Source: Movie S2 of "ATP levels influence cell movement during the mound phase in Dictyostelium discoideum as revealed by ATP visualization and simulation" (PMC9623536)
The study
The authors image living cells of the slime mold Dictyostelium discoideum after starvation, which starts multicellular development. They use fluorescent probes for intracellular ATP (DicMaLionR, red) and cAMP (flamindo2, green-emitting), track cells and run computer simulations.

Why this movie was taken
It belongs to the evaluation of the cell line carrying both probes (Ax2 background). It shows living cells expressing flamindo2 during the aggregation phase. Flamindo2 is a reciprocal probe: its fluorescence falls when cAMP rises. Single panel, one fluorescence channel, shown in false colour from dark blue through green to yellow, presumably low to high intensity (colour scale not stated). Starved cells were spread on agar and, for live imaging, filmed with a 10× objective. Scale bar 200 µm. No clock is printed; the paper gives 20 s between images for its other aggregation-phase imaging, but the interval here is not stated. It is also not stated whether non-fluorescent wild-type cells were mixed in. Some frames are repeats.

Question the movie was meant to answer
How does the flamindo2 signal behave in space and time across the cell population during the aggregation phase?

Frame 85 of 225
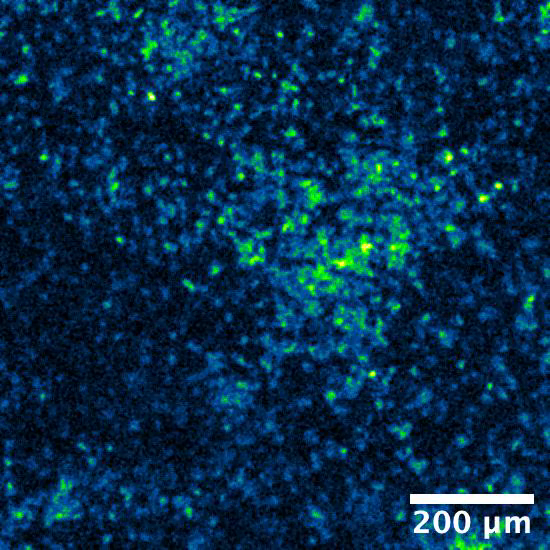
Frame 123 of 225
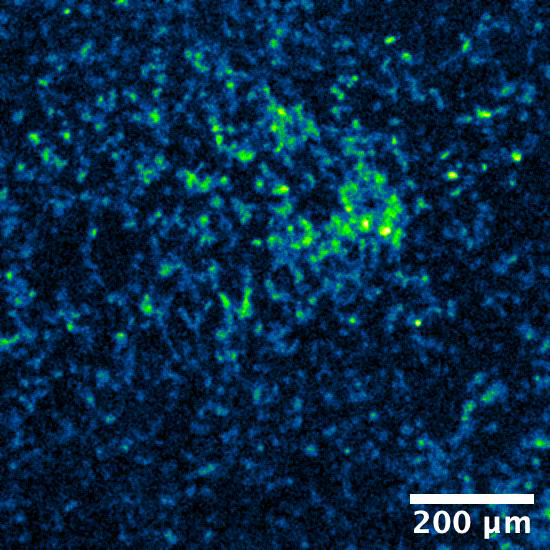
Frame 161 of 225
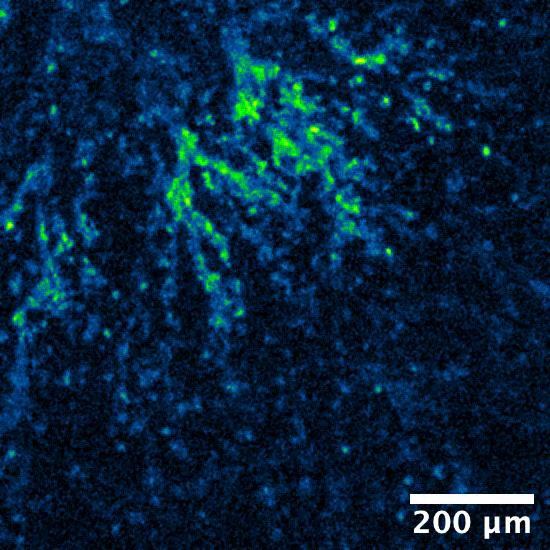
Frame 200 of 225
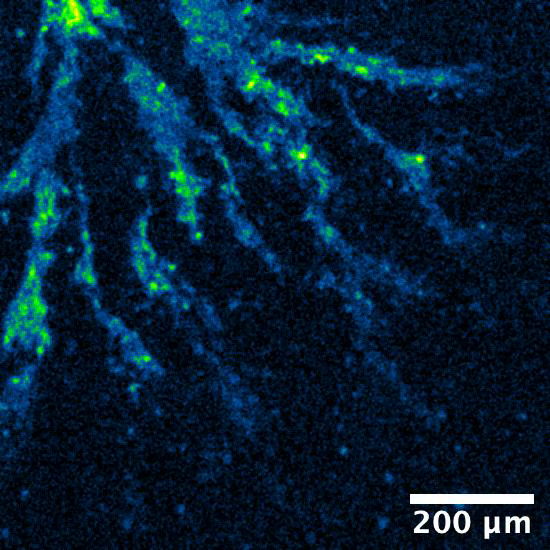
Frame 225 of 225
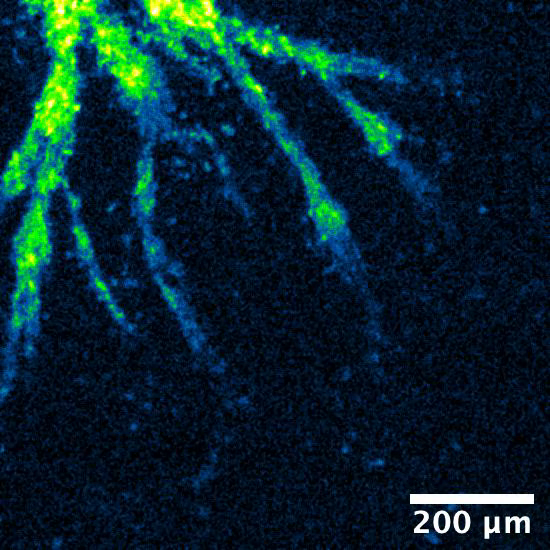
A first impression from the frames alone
Inner stream ends skip a cAMP pulse while outer stream parts keep cycling. In frames 193-218 the left apex and the converging mass to its right are mostly in opposite phases: mass bright and apex dim at 193, 199 and 212; apex bright and mass dim at 200, 205 and 218. At frame 225 both are bright, with almost no dim interval along the inner left stream. My notes place the missing dimming near frame 223, while bands farther out continue. This fits a late, blocked or absent cAMP pulse. Possible causes (inference) are a source pause, conduction block in fast-paced cells that have not recovered from adaptation, loss of a spiral core, or an approach to the non-oscillating state. Bleaching or focus loss would not brighten the inner ends selectively.

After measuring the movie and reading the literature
Inner slime-mold streams run late for a pulse
In the last minutes of one movie, slime-mold cells nearest the gathering point stay bright past the time their next cAMP pulse was due; only the very innermost cells are seen to lose a whole beat, and most of the moving bands farther out are older pulses still travelling.

The needed test, a longer recording with the wave centre in view, cannot be run: the movie stops one to three minutes after the pulse was due, and no other movie opened carries a cAMP signal. What follows is one event.

Starved Dictyostelium cells relay pulses of cAMP, and flamindo2 dims as each pulse passes. Here pulses run outward along streams from a centre above the field. After removing repeats there are 180 images, one per minute by the match to Fig. S4b. The period shortens from 7.5 to about 4 min.

The reported brightness is real. Of 15 positions due to dim by the last image, 14 did not dim normally: 7 of 7 on the left stream, 4 of 5 on the second, 3 of 3 in the mass. Nine are overdue by more than a minute. Only the innermost left position has lost a whole beat; elsewhere 'late' is the safe word. Silence longer than 1.35 local periods never covered more than 3 connected blocks from minute 40 to 179, and covered 19 at minute 180. Focus and drift do not explain it.

Several measurements cut against the first reading. The outer bands are mostly older waves still travelling. In the second stream, three outer positions dimmed on time while the base dipped weakly or not at all, so not all tissue lost the pulse. The mass is at most a minute overdue. The period-scaled test stands out at the last image only. Apex and mass are not in fixed antiphase: the apex increasingly led.

The cause is untested. A pause or rearrangement of the unseen centre fits best, because the last apex dips were already shallow and the silence moved outward; the outer second stream counts against it. Failure of cells paced too fast is less likely than I first judged. The apex did reach 3.5 min, near the pace at which Ford et al. saw missed waves, but inner left tissue ran at 3.75 min, the mass had slowed to 4.3, no alternation appeared, and Hashimura et al. report regular 2.5-min oscillations in loose mounds. Entry into the slug's steady state would be early.

The source paper, in the parts read, neither mentions nor plots it. The nearest known work is Singer et al., who report frequent complex signalling changes at this stage. Only the detail of one late inner pulse is left as new, so interest is modest.

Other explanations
1. Rate-limited relay failure, cells paced too fast (about 25%, lowered). FOR: apex intervals fell to 3.6 and 3.5 min (bootstrap 3.3-3.7), and Ford et al. (PMC10027319, opened) saw missed waves for pacing faster than every 3.5 min. AGAINST: no strong-weak alternation at any of the left positions; inner left tissue ran at 3.75 min, the overdue mass had slowed to 4.3 min, and the outer left stream cycled at 3.9. Hashimura et al. (PMC6345914, opened) find regular 2.5-min oscillations in loose mounds, so a 3.5-min limit may not hold at this stage.
2. Ordinary lateness (about 15% overall; likely for the mass and outermost left position). AGAINST at the apex: 7 min or more against earlier intervals near 4.5.
3. Onset of the non-oscillating state (about 10%). FOR: bright flamindo2 means low cAMP. AGAINST: reported at slug formation, after rhythmic loose and tight mounds.
4. Artefact (about 5%). Focus, drift, repeats checked; crowding and some colour-scale compression near the apex may shrink dips, but earlier peaks in the inner left stream fell by half and its last values did not.

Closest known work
Nearest: PMC6478855 (opened), Singer 2019. Complex changes in cAMP signalling are frequent at the stream-to-mound transition, and in tgrB1-/tgrC1- streams waves travel in pairs or threes separated by inactivity. Same: stage, streams, pauses. Differs: the grouped waves are in the mutant; no single late inner pulse appears in the passages read. Its Movie 8 could not be watched and may show the same.
PMC10027319 (opened), Ford 2023: missed waves under fast optogenetic pacing of earlier, unstreamed cells.
PMC6345914 (opened), Hashimura 2019: same probe; oscillations shorten, then vanish later and gradually.
Left as new: only the place and timing of one late inner pulse in this movie.

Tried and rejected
Strong-weak alternation before the event: dip depths at all left positions checked, none found. Conduction block as the favoured cause: withdrawn, since inner left and mass tissue ran slower than Ford's limit and loose mounds are known to cycle at 2.5 min. Retreat of tissue as the cause of the second stream's outer dimming: rejected. Fixed 5-min silence limit: unusable before about u150, where normal clusters reach 20 blocks; replaced by a period-scaled limit. Continuing outer bands as proof of a live source: rejected for the left and right streams. A clean miss in the mass: downgraded to slightly overdue. Focus, drift, repeats and saturation checked.

